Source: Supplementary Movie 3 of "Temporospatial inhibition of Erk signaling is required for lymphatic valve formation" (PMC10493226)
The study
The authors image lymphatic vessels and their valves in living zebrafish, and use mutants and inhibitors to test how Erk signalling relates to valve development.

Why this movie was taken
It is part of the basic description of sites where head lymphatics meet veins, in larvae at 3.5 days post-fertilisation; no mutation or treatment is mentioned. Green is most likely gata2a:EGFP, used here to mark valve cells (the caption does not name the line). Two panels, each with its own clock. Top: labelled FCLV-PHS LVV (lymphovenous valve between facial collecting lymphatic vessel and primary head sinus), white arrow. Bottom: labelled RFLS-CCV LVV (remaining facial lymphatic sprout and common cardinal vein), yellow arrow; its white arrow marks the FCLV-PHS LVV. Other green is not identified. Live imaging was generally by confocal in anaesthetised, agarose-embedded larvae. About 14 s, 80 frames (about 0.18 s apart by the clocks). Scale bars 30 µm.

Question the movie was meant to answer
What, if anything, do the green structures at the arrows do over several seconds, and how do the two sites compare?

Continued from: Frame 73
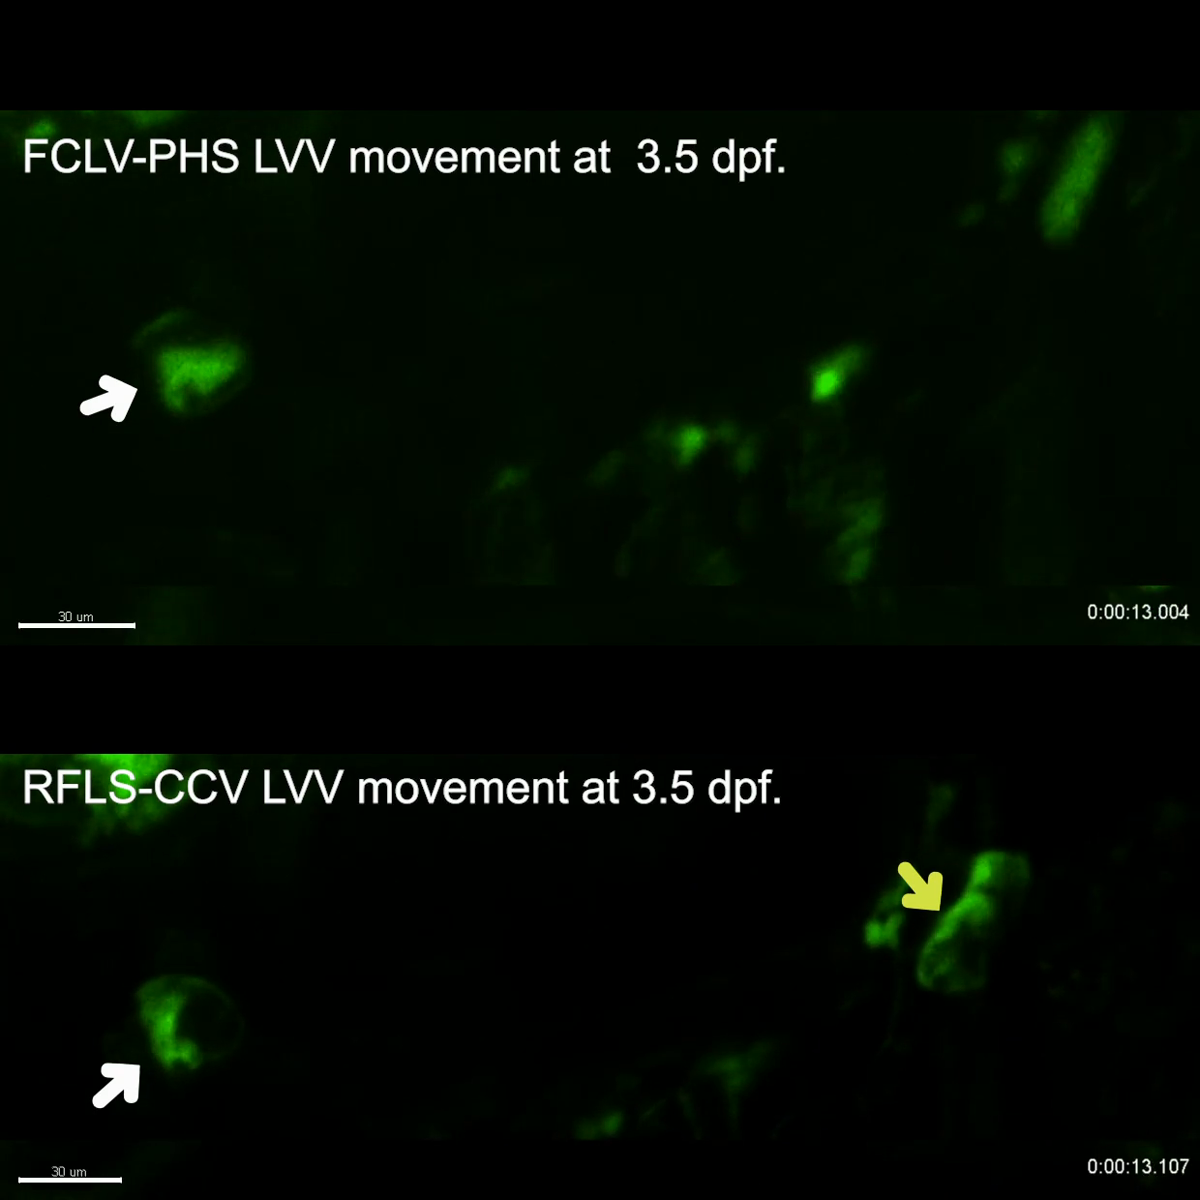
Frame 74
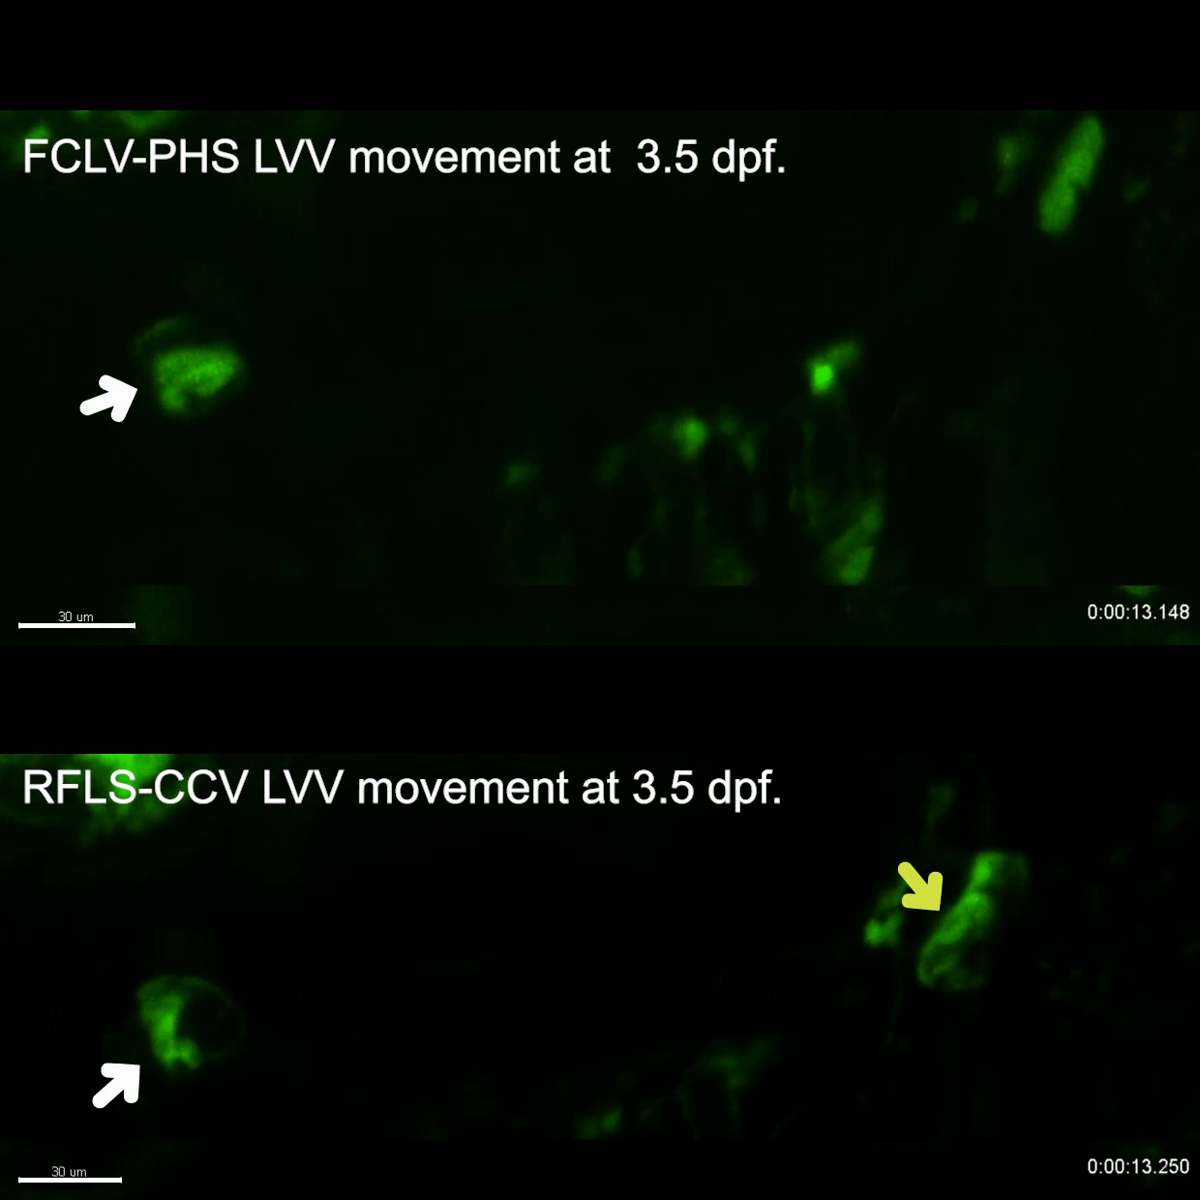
The FCLV-PHS valve cells begin to part, or are caught closing: by 13.15 s the wedge looks fuller, its lower notch is shallower and a very faint dark seam lies between the bands. This is much weaker than the clear clefts, so it is at most a partial separation, and tilt through focus could also produce it. The surrounding tissue keeps moving with what is probably the heartbeat: the elongated cell and the intermediate labelled cell shift by roughly 2 µm, and thin outlines sharpen beneath the intermediate cell, so part of that motion is in depth.

The RFLS-CCV inner band swings from the oblique edge out into the interior within 0.14 s, while the outer wall and adjacent patch hold almost the same place. The strip of labelled cells becomes broad and its upper bend softens. With so little transport of the whole valve, this is probably a full stroke of an anchored leaflet, although the outward position does not show whether the passage is open or closed. The lower FCLV-PHS valve is unchanged.

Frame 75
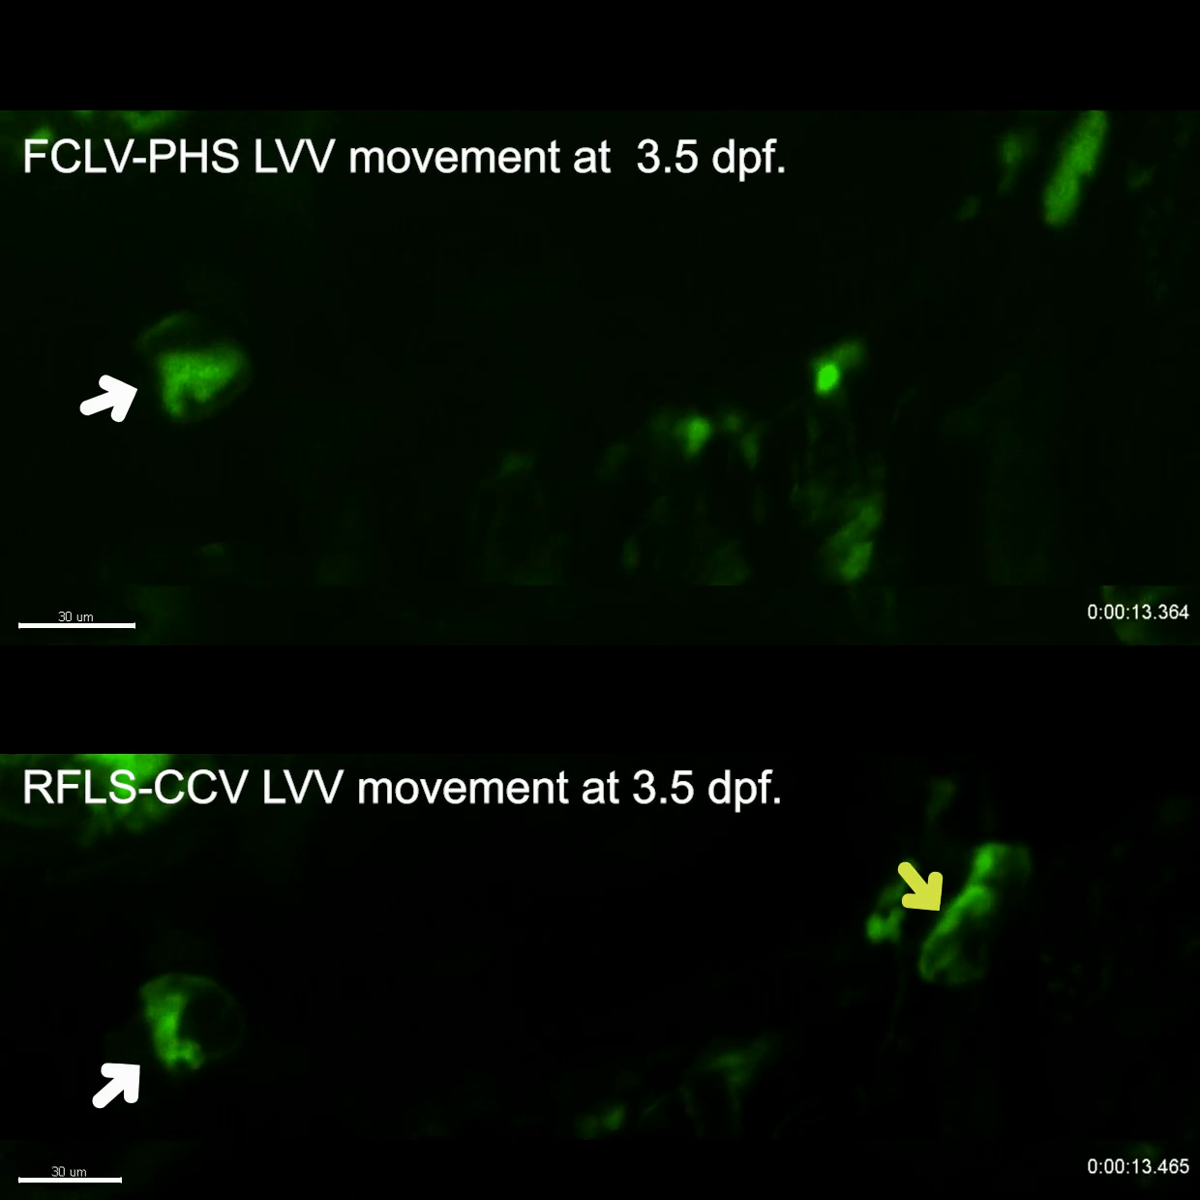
The RFLS-CCV inner band recoils toward its base. The broad band of labelled cells seen at 13.25 s is, by 13.47 s, a narrower, sharper strip against the oblique edge, leaving a darker interior behind it. Its bend at the upper end remains, as though the leaflet is held there and swings mainly along its free length. The whole valve is carried about 2.5 µm and the adjacent patch about 1 µm, which does not explain the narrowing, although tilt through focus could add to it. This completes another out-and-back stroke, as expected of an elastic leaflet under alternating pressure.

The FCLV-PHS valve cells stay joined with no cleft. Their lower notch deepens again and the outer rim shows more clearly, so the fuller wedge with its faint seam at 13.15 s was a brief, reversible change. The elongated cell shifts 2–3 µm, again without parting the bands. The lower FCLV-PHS valve moves about 0.5 µm and keeps its form.

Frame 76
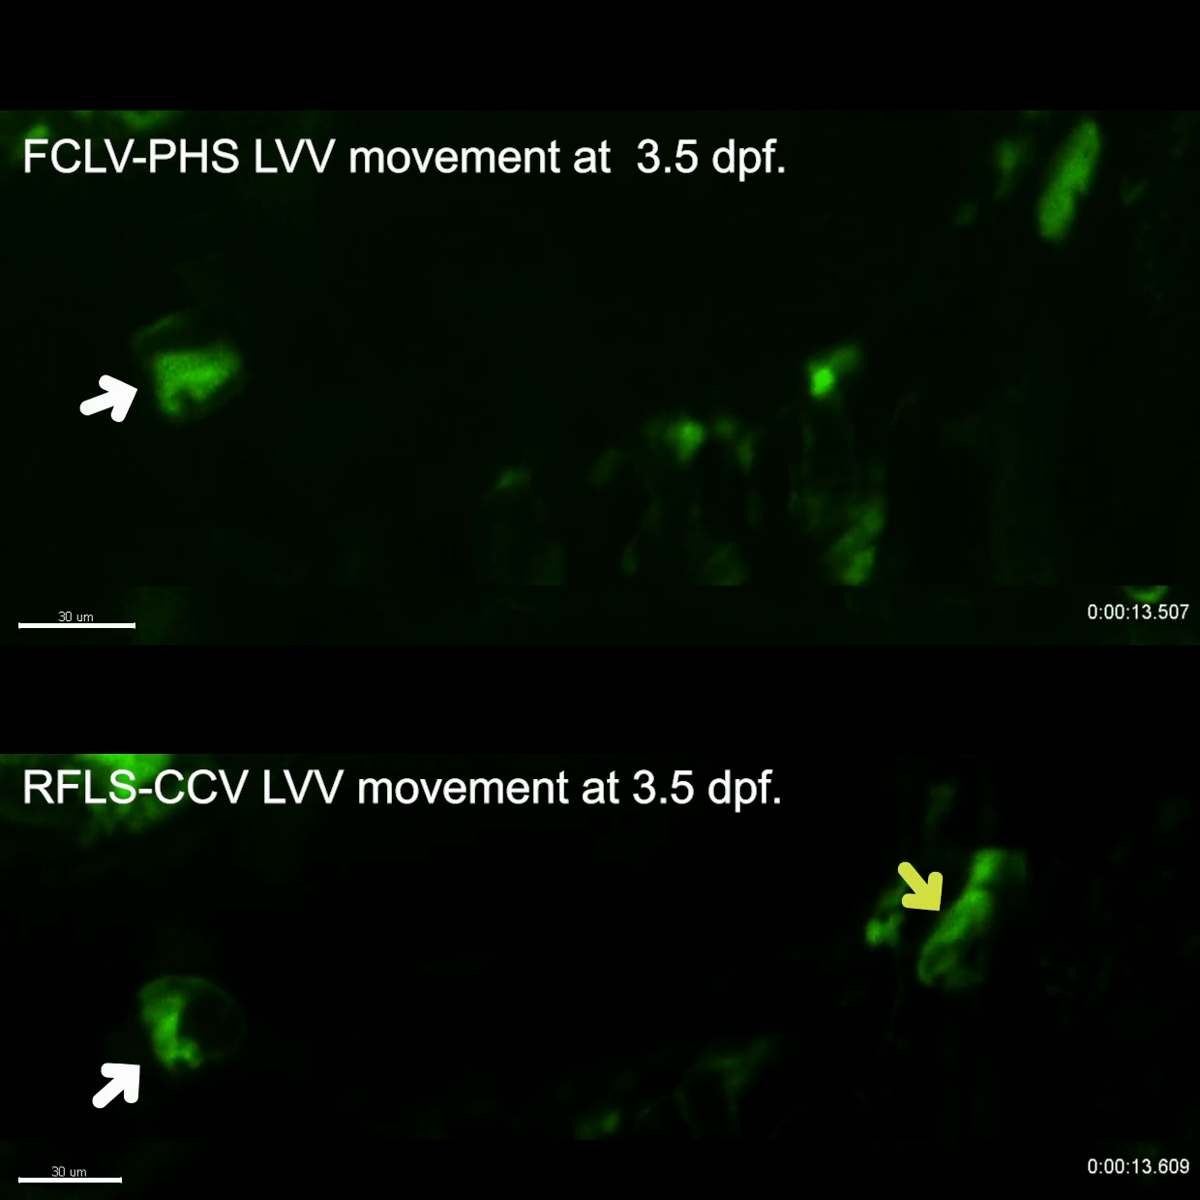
The RFLS-CCV inner band swings out from the oblique edge again, only 0.14 s after it was seen recoiled. Its narrow strip becomes a broad band of labelled cells well into the interior, with the bend at the upper end retained. The valve and the adjacent patch return by about 2 and 1 µm, so transport is shared, whereas the broadening belongs to the band. That suits an elastic leaflet held near its upper end and pushed out by another brief pressure change, although tilt through focus could contribute.

The FCLV-PHS valve cells stay joined in the notched wedge, shifting about 1 µm, while the elongated cell swings back by about 4 µm and the intermediate cells by roughly 2 µm. The tissue is again deformed, probably by the heartbeat, without parting the bands. The lower FCLV-PHS valve keeps its form, and flow remains unseen.

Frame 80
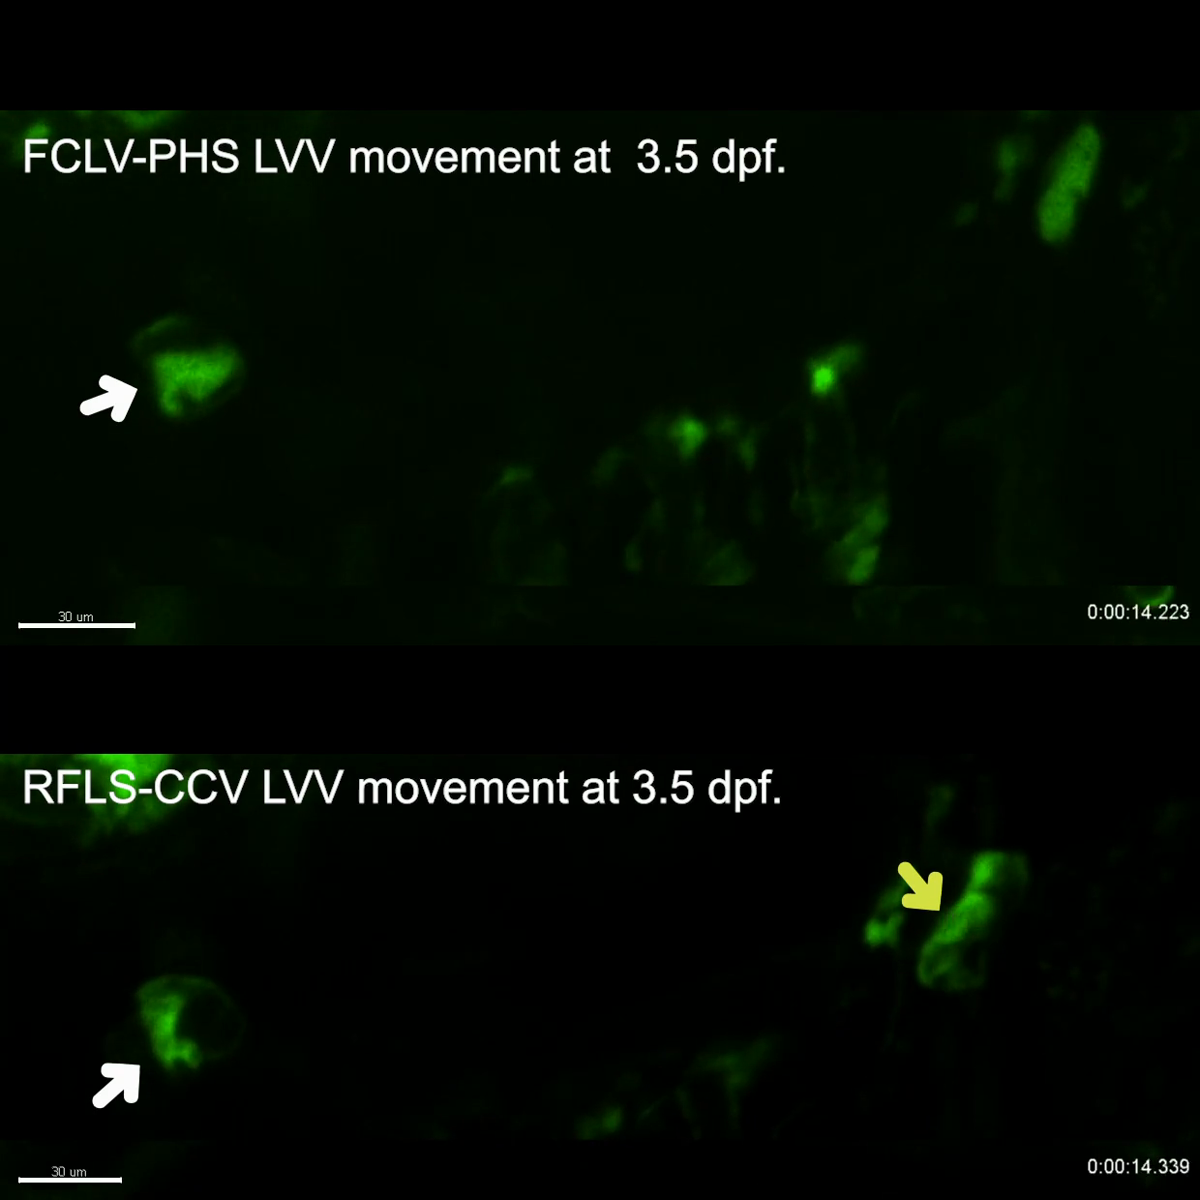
The RFLS-CCV inner band ends the recording with two further strokes. Out in the interior at 13.61 s, it lies against the oblique edge by 13.83 s, is out at 13.97 s, in again by 14.20 s and out once more at 14.34 s, while the outer wall and adjacent patch change little in form. One steady cycle of 0.37 s, 2.7 per second, places nearly every position in the whole recording: the flap spends about a third of each cycle against the edge and most of the rest out, with quick strokes between. That regularity fits an elastic leaflet driven by the heartbeat.

The FCLV-PHS valve cells stay joined in the notched wedge throughout, with no cleft, and the lower FCLV-PHS valve keeps its form.

Over the whole movie, both outlets contain valve tissue that moves reversibly within fractions of a second: a stroke on every cycle at RFLS-CCV, and only scattered, uneven separations at the upper FCLV-PHS valve. Anatomy, focal plane or local pressure could explain that contrast; one-way lymph flow remains untested here.

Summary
Lymphovenous valves let lymph drain into veins while limiting blood backflow. Valve cells, probably marked by gata2a:EGFP, already move reversibly at both outlets in these 3.5-day larvae. At RFLS-CCV, an inner band swings about 2.5 µm out from an oblique edge and back in a steady cycle of 0.37 s, 2.7 per second, which fits samples across the whole recording. It lies against the edge for about a third of each cycle. At the upper FCLV-PHS valve, a dark cleft separates two joined bands at 0.00, 0.38, 2.33, 6.28, 9.03, 11.91 and 12.27 s, with partial separations at 10.48 and 10.84 s and a very faint one at 13.15 s; in other samples the bands form a packed wedge. Single separations last less than about 0.36 s and fit no one steady rhythm. Surrounding tissue also rocks by up to about 4 µm and passes through focus.

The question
Largely answered for movement. Structures at both sites move reversibly within fractions of a second. The RFLS-CCV flap strokes regularly; runs of outward samples, such as 7.78–9.14 s, arise because the cycle is slightly longer than two samples. Its rate is close to larval heartbeats (2.1–2.3 per second in slightly younger tricaine-treated larvae at about 20 °C [PMC13498993]), so the heart is the likely drive, although it is not in view. The upper FCLV-PHS bands part only in scattered samples. The FCLV-PHS valve in the lower recording hardly changes, so the contrast may reflect focal plane, anatomy or pressure. Opening, closure and flow direction cannot be established without labelled lymph or blood.

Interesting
1. The upper FCLV-PHS cleft is local: at 2.33, 6.28 and 9.03 s the upper band bows outward while the rim beside it stays within about 0.2 µm, and large tissue displacement near 9.90 s opens nothing. Local pressure may bend the leaflets. Moderately sure; rapid volumetric imaging would exclude tilt through focus.

2. The two outlets keep different time. A flap facing the common cardinal vein may feel every venous pulse, whereas the FCLV-PHS bands may part only when lymphatic pressure briefly wins. In zebrafish larvae, anaesthesia removes the muscle movement thought to push facial lymph [PMC9299638], which could make such moments rare. Low to moderate confidence; faster imaging with the heartbeat recorded, with and without stopping the heart, would test this.

3. The lower FCLV-PHS valve keeps a plate beside a dark, rimmed space. In a companion recording from this study, a wild-type FCLV-PHS valve at 4 days has a similar cup-like form, and a red cell passes its rim and leaves along the primary head sinus. The space may therefore be a pocket on the venous side rather than an open passage. Low confidence; labelled lymph and blood imaged through the whole valve would decide.

